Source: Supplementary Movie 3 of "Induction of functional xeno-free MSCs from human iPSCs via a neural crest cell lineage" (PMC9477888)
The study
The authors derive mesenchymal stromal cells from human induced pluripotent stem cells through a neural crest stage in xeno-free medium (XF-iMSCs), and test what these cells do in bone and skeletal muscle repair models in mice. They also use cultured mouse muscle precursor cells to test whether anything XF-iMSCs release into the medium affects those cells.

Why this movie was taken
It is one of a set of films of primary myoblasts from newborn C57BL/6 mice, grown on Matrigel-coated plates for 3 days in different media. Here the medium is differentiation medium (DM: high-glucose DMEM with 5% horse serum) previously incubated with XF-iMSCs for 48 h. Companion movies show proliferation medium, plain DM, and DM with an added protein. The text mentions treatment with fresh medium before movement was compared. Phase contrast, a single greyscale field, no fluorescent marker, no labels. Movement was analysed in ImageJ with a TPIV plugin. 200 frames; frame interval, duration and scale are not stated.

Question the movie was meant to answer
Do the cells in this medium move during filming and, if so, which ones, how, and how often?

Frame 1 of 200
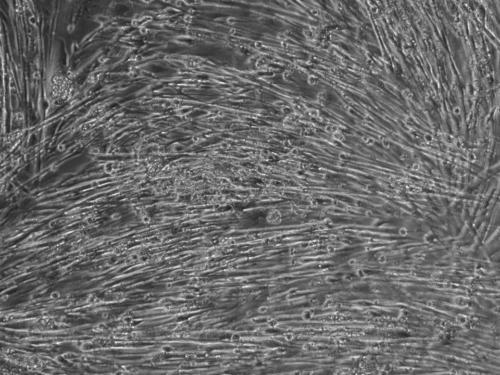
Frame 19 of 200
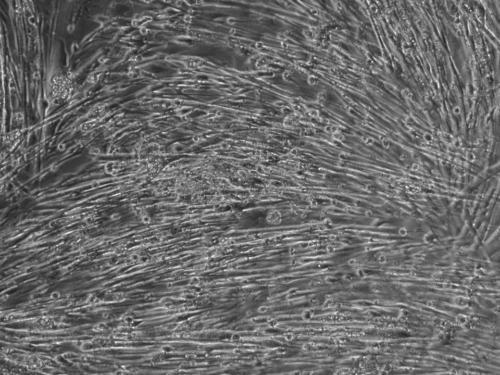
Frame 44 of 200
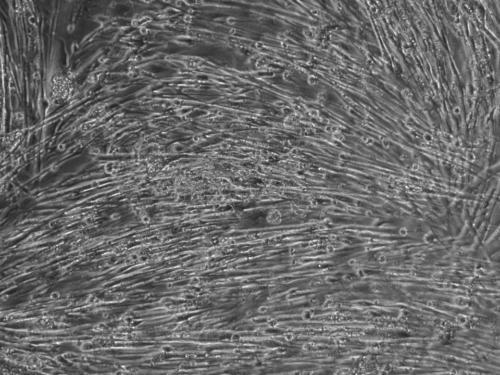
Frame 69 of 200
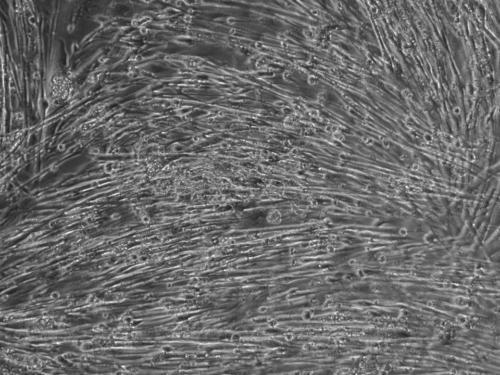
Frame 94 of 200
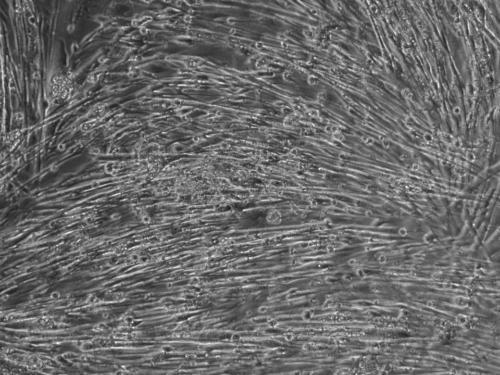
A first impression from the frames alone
Later intervals are about twice the early one, as if a steady pacemaker's beats were partly lost. Seen in frames (peak times in the notes): from 22 to 77 the central band makes 17 pulls at a nearly constant spacing, averaging about 3.4 frames, and no peak departs from an even rhythm by more than about one frame. Later most of the sheet often pulls about every 7 frames (near 134-135, 142, 149, 156, then 183, 190, 197). Between 94 and 109 the intervals mix about 7 and about 3.5-4. The pause from 9 to 15 also suggests one omitted beat. Even the 156-to-183 gap is close to eight early intervals. Inference: the pacing cells may keep firing while the signal fails to leave them (exit block), so slowing would be loss of propagation rather than a slower clock. A pacemaker that slows in steps, or resets, is the main alternative. With integer frame times and so short a period, agreement of phase is weak evidence; the near-doubling of the interval is stronger. The peak near 127 does not fit the extrapolated rhythm.

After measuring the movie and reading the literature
One muscle-culture band skips beats its neighbours keep
In one film of a twitching mouse muscle-cell sheet, a strip of cells skipped 7 of 18 fast beats that its neighbours made and none of 14 later, mostly slower, ones; the whole sheet's later slowing to about half rate shows no sign of a hidden steady clock.

The culture is a sheet of young mouse myotubes that twitches together, and almost all movement is one repeating pull. From about frame 17 to 76 it contracts 18 times with a period of 3.46 frames. Later, seven slow intervals average 7.31 frames against 6.93 for twice the early period; five others are 3.9, 4.2, 4.3, 12.8 and 26.7. The near-doubling is there, but loosely.

The tests for a hidden steady clock came out against it. Late beats hold no fixed phase with the early one (R=0.28 against 0.89), and letting the period vary does not beat chance. Early pauses are about 1.6-1.9 periods. In the long gap no coherent pull occurs (at most 7 of 1203 locations per frame). One weak result favours it: late intervals lie slightly nearer whole periods than random scaling gives, p=0.049. A source outside the field, or one firing without movement, cannot be tested, and small twitches would often be missed. The simplest reading is that the source itself slows and becomes irregular.

The clearer result is one the reader did not list. A band below the central arch follows 11 of 18 fast beats and 14 of 14 later ones, while four other territories step on 18 of 18 fast beats and a fifth on 17 of 18. Patch cross-correlation separates 12 followed from 8 dropped beats without overlap. The band is not a separate oscillator: its onsets keep to the sheet's beat grid (p=0.0008). When its own last contraction was four or more frames earlier it followed 21 of 21; when less, 6 of 14.

Skipping is seen; its cause is inferred. Slow recovery fits, but there is no sharp threshold, no consistent delay before a skip, and fast beats all come early in the film, so rate and time cannot be fully separated. Whether excitation fails to enter, or enters without contraction, needs voltage and calcium imaging.

The odd peak near 127 is a second pull confined to the central arch, clear after 4 of 14 late beats.

None of this repeats in the three companion films: two do not beat and the PXDN film is irregular. The paper plots only total movement and one vector map. The nearest opened study, PMC6190753, shows synchronous myotube sheets in which not every electrode joins each spike; PMC5095645 describes failed spread between coupled myotubes. What remains new is a small, single-film case of patterned regional skipping. The deciding test is to pace such a sheet up and down in rate while imaging calcium over a wider field.

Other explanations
For the whole-sheet slowing:
A. Exit block of a steady hidden pacemaker (the reader's reading). Tests that came out against: phase lock to 3.46 frames absent (R=0.28); with period free, best R=0.68 at 3.69 frames, just below the null 95% level of 0.69. For: mean slow interval 2.11 periods, three of seven at 1.96-1.99; p=0.049 above; the band proves beats can be lost locally. Test not possible: sources outside the field or firing without motion. Small in-field twitches are poorly excluded, since an injected 0.3 px shift was detected 54% of the time and 0.1 px 1%. Exit block with growing delay (Wenckebach type) would allow shorter pauses, but timing error of about 0.3 frame is too coarse. About 0.18.
B. Reset or takeover by another source. The same central and lower territories lead in early and late beats, so nothing in the field supports it; the event at 112-114 shows an altered order once. About 0.15.
C. Missing frames or another recording fault changed the intervals. Relaxation in the gaps is smooth; not fully excluded. About 0.05.

For the local skipping:
D. Recording artefact: cannot make one band skip while neighbours beat. Under 0.02.
E. The band is merely dragged or masked by neighbours. Against: it keeps relaxing while neighbours contract and has its own movement axis. About 0.05.
F. The band is an independent oscillator. Against: onsets keep to the sheet grid (p=0.0008) and 14 of 14 late beats are shared. Under 0.05.
G. The band changed with time, not with rate. Not separable in this film. About 0.2.

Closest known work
Nearest opened: PMC6190753 (passages). Mouse primary myotubes on dense electrode arrays become synchronous over the chip, spikes start at different sites and travel in different directions, and not all electrodes take part in every spike. Same: synchronised nerve-free sheet with incomplete participation. Differs: electrical, up to about a month, and no repeated 3:2 or 2:1 skipping by one region in the passages read.
PMC5095645 (opened in passages): rat myotubes at 3-14 days are electrically coupled, fire concomitant bursts, and show subthreshold potentials attributed to spread that fails to fire a neighbour or fails at branches. Same: failure of spread between coupled myotubes. Differs: no movement map and no dependence on rate in the passages read.
Abstract only, not opened: PMC12905712 (sinoatrial exit block with pauses shorter than two cycles) and PMC5644204 (arrhythmia in cardiac monolayers).
Left as new: the mechanical map of one region skipping 7 of 18 fast beats with recovery-dependent following, in a myotube sheet. Ten searches found no match, in open papers only.

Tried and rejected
Phase lock of late beats to the early clock: absent. Period left free: best R=0.68, not above the null 95% level of 0.69. Closeness to whole periods: p=0.049, one of several tests, weak. t-test against exactly two periods: p=0.06. Twitches in the 163-181 gap: isolated single-frame outliers, no coherent event, low sensitivity. A normalised gap scan was dominated by poorly moving locations and discarded. Twitch-model fit for better timing: RMS error about a quarter of signal SD, no gain. Lengthening delay before a skip: inconsistent, not claimed. A sharp recovery threshold: not found, 6 of 14 short-rest beats still followed. Central repeat pulls as a rule after long pauses: rejected, only 4 of 14 late beats and not after the 10.4-frame pause; the earlier listing of 114 as a fifth is withdrawn. Checks failed with script errors and were redone.

